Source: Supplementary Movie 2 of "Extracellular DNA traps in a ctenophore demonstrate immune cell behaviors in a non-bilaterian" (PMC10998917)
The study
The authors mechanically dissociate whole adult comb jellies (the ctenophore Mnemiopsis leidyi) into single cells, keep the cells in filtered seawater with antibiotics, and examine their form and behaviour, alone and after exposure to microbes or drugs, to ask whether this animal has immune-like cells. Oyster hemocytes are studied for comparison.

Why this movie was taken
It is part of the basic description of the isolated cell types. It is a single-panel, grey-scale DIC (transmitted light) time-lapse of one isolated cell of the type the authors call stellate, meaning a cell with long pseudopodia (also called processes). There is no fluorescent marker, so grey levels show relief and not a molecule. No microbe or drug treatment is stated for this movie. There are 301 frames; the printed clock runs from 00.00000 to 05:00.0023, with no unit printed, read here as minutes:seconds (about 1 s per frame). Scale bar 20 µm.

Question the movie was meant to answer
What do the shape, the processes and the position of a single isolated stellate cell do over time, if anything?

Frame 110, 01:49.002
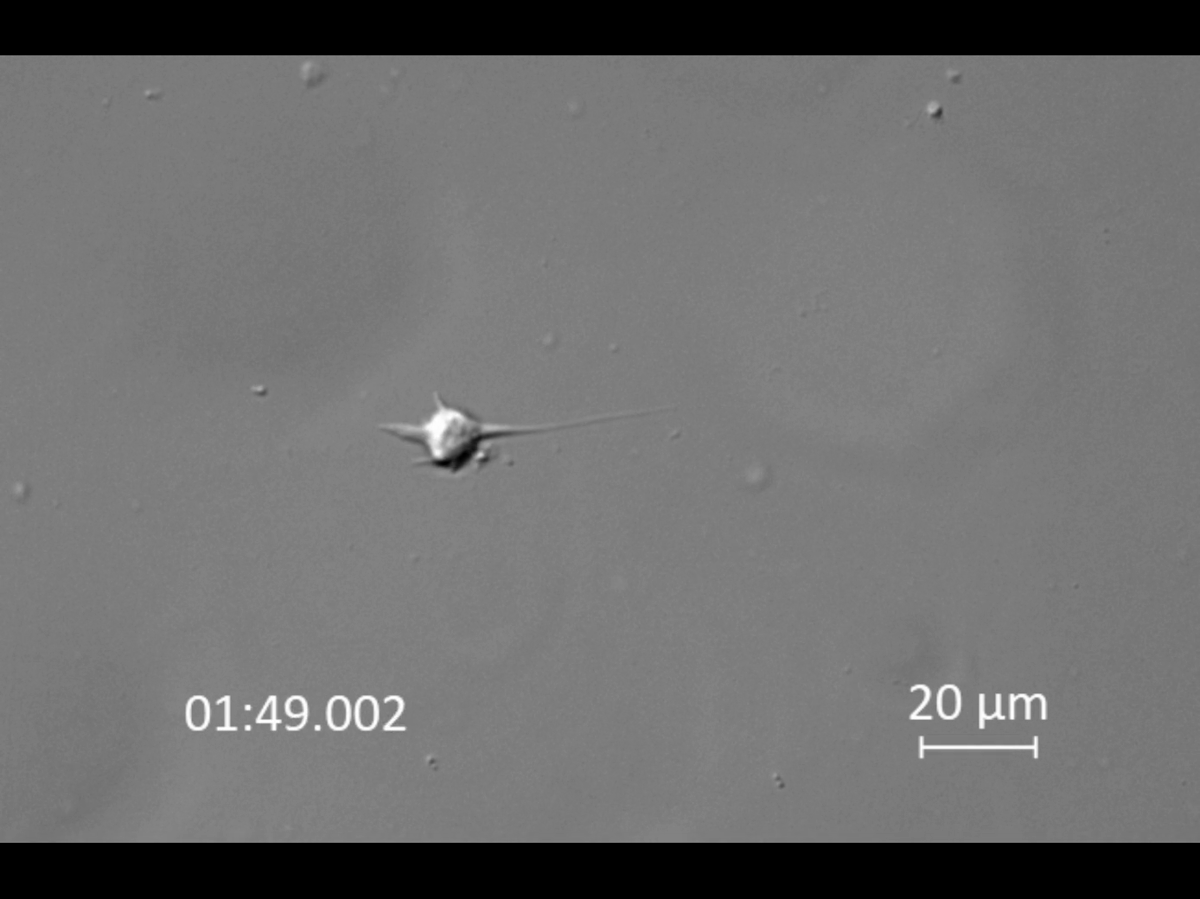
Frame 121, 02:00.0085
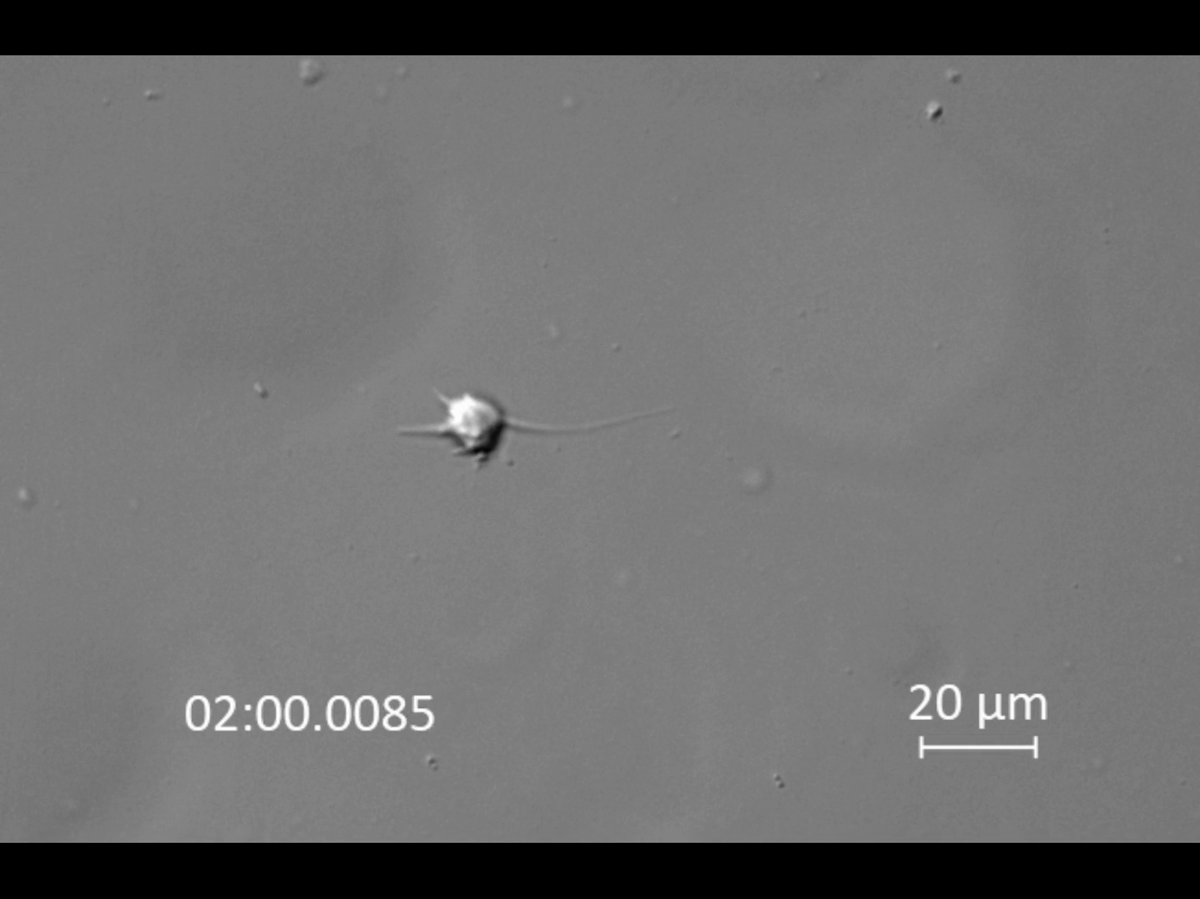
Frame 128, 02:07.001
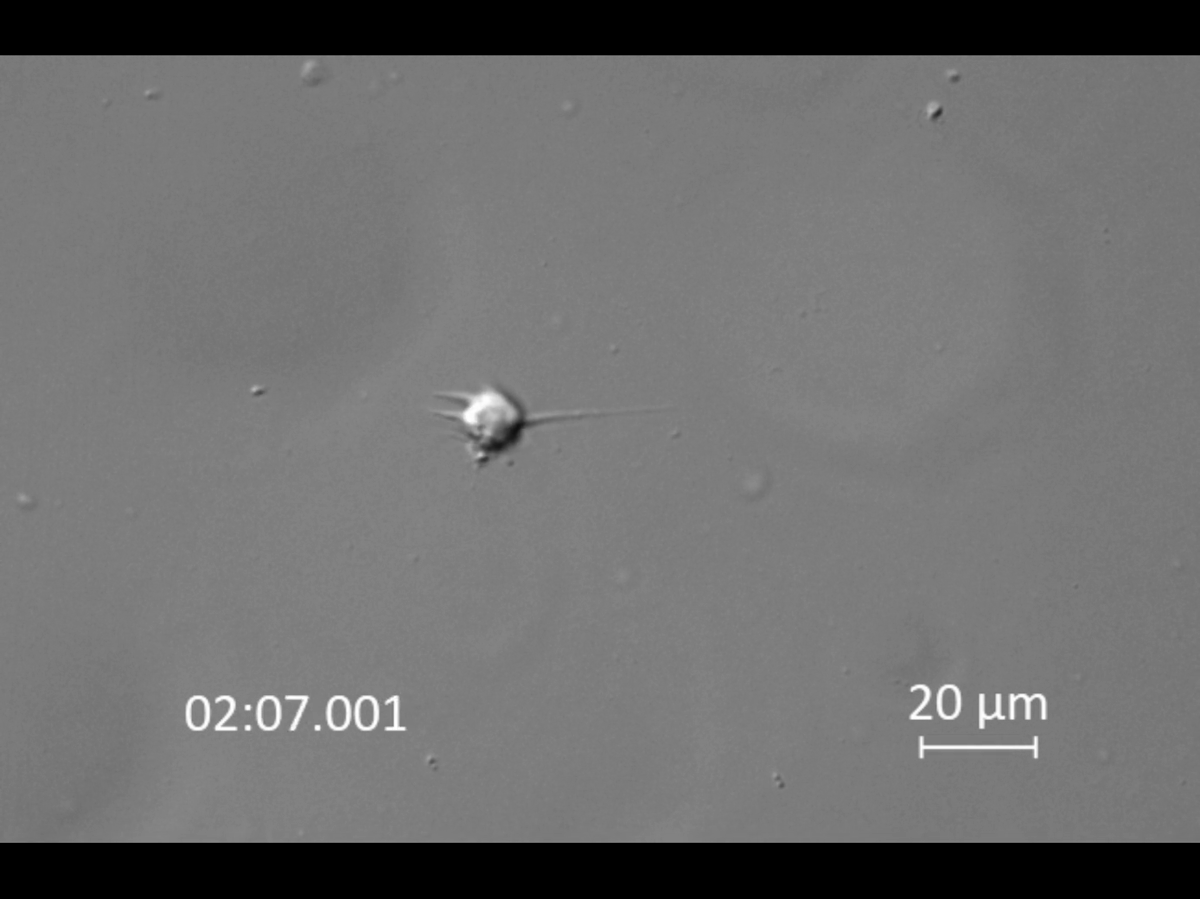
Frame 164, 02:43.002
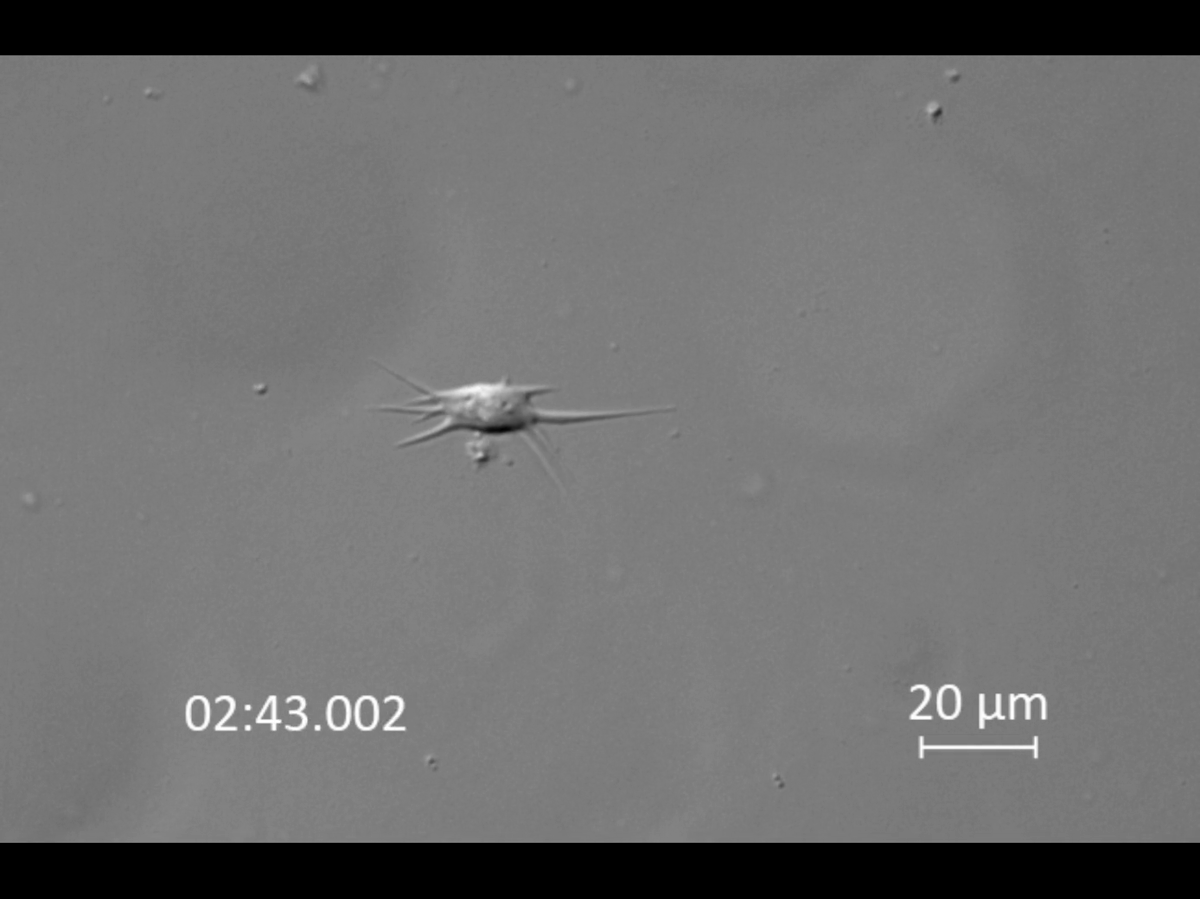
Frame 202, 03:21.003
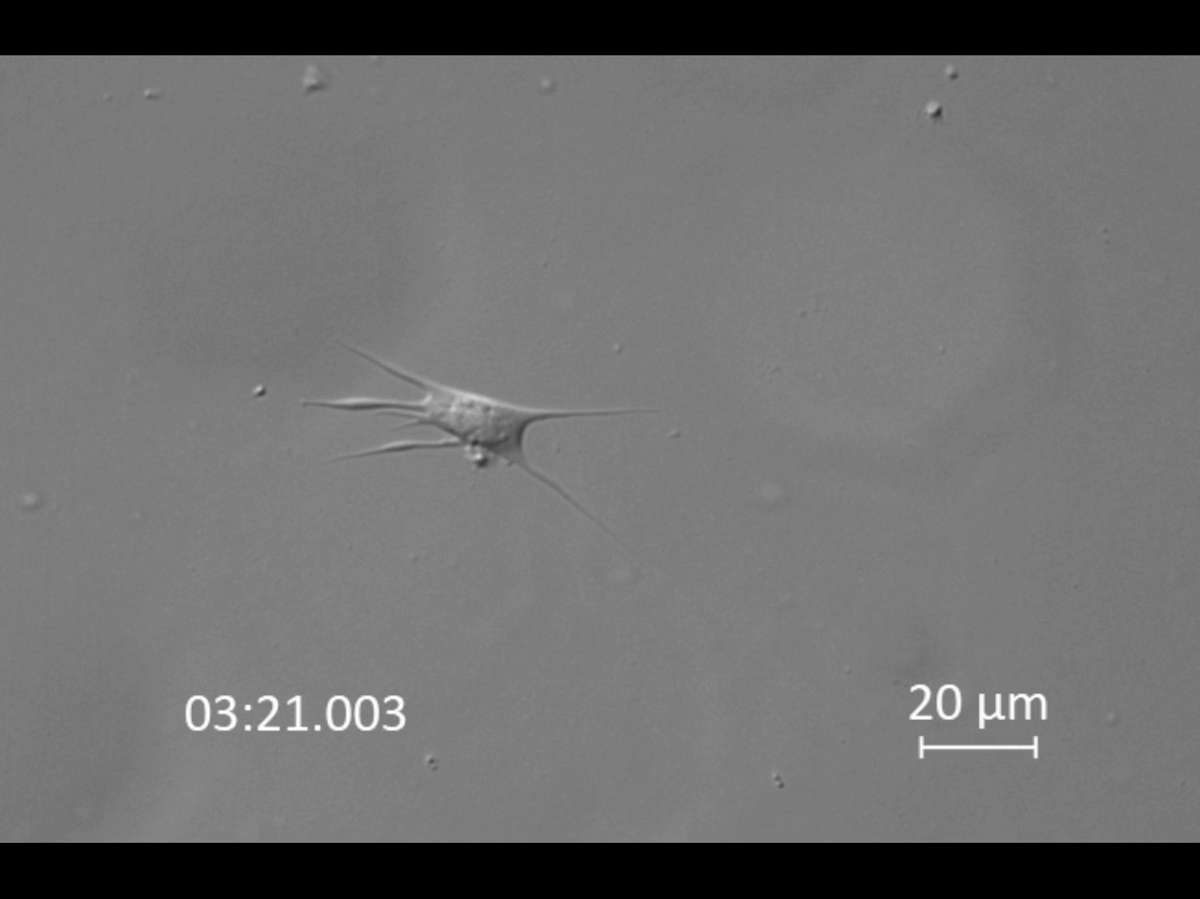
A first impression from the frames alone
Processes repeatedly swing sideways, meet and zip into single arms. Seen: a fine rear process leans onto the trailing arm (about 01:31-01:33). A swinging process lands on the main arm's thread and kinks it (about 02:20), and the thread then straightens and thickens. Two clump-side strands become one (about 02:50). The forked rear strands close into one tether (about 04:19-04:30). Known: actin bundles and retraction fibres can zip together in other cells. Inference: coalescence may be a regular way for this cell to build or remove arms, because the same outcome occurs at several sites and in both growing and retracting processes. The kink suggests real mechanical contact rather than overlap in projection. Whether membranes fuse or only adhere is unknown. The background does not mention this behaviour.

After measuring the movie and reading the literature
Comb jelly cell's arms meet and merge
In the one comb jelly cell filmed, thin arms several times swung sideways until they met a neighbour and the two looked like one arm, once visibly bending the arm that was caught, while other neighbouring arms stayed apart and one arm sprouted or split off a new spur.

Thin protrusions of crawling cells can stick to each other and so rearrange. The first reader saw this in an isolated stellate cell of a comb jelly. First, what is missing: this is one cell without membrane or actin label, and no other movie of the paper can resolve a join (0 of 4). The idea that joining builds arms also failed its one available check: arms that did not join thickened in the same period.

What is seen is real. Of the four listed events, three end as one strand. The best comes at 2:20. A retracting arm has left a thread whose far end is fixed, and a new process swings up towards it. Within one second the thread, steady for the previous 12 s or so, is drawn 2.1 µm onto the process's tip (2.8 µm at peak) while its far end moves about one pixel. Strands that only cross in projection cannot bend each other. The thread had earlier sagged without contact, but smoothly, not with a vertex at a process tip. Later the thick part of the arm advances about 13 µm along the thread at roughly 1 µm/s, then falls back within about 20 s.

At 1:31-1:33 two processes 2.5 µm apart close, tip first and base last. At 4:18-4:28 two rear strands become one and the fork closes towards the body; passive collapse explains this as well. The clump-side pair near 2:50 is ambiguous: a process swings over 50° in 10 s to lie against its neighbour, but a faint doubling persists. Two further possible joins may be webbing at the base. At least two neighbouring pairs stay 4-5 µm apart for about a minute, and a spur opens on the leading arm.

The best account is contact and adhesion followed by zipper-like alignment. That is inferred; membrane fusion is untested, and a regular arm-building method is not shown.

The paper says only that these cells vary the length and number of pseudopodia and absorb processes; Figs 1 and 3 mark no joins, and the supplementary figure pages were not viewed. The behaviour is known in kind: fibroblast filopodia collide and zip together, tips first, in seconds; axon shafts zipper more slowly; filopodia sweep in many cell types. What is left as new is one example in a ctenophore cell. A membrane dye and actin label at one frame per second, counting joins and near misses blind over many cells, would decide whether it matters.

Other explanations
Projection overlap: under 5% for event 2 (kink); about 15% for events 1 and 4; about 30% for event 3. 
Independent thickening or withdrawal: for the thickening after event 2 this is about 65%, because unjoined arms thickened in the same period and the thread's old thick base was already weakening before contact (x=570 relief 46 to 15, frames 133-137). It does not explain the kink. 
Thread moving by itself: it sagged smoothly at frames 112-120, so sideways motion alone proves nothing; a sharp vertex at the process tip within 1 s makes this unlikely (about 5%). 
Webbing or body spreading filling the gap: about 40% for the two extra joins. 
Passive collapse of retraction fibres: about 60% for event 4. 
Flow or drift: unlikely, as fixed specks and the clump stay put. 
Splice or display artefact: no support.

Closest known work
Nearest: PMC7296148 (opened): in fibroblasts, filopodial actin bundles drift sideways, collide and fuse 'in a zipper-like manner' over several seconds, tips first. Same: sideways motion, tip-first closing, seconds. Different: short bundles embedded in a lamellipodium, mammalian cells, no kinked anchored thread. It cites Svitkina et al. 2003 (not opened). 
PMC5478281 (opened): axon shafts zipper and unzipper by adhesion against tension, vertex 0.3-2 µm/min. Same mechanics; different: separate axons and far slower than the 1-3 s closures here. 
PMC8960877 (opened): filopodia sweep and rotate in many cell types; the matched passages do not treat joining. 
PMC8843091 (abstract only): retrograde neurite zippering in C. elegans. 
PMC10998917 (source, opened): same cell, joining not described. 
Left as new: the same kind of behaviour in free arms of one ctenophore stellate cell. Searches found no match.

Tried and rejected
Duplicated frames, drift and brightness steps: none that matter. Arc profiles followed the swing in event 3 but did not reliably resolve the two-to-one step. 'Every close pair joins': rejected, two pairs stay apart. 'Only joining occurs': rejected, a spur opens. 'Joining causes thickening': not supported, because unjoined arms thicken too. Joins in Movie 1: sampling too coarse. DIC relief was not treated as mass, because it depends on strand direction and body height.

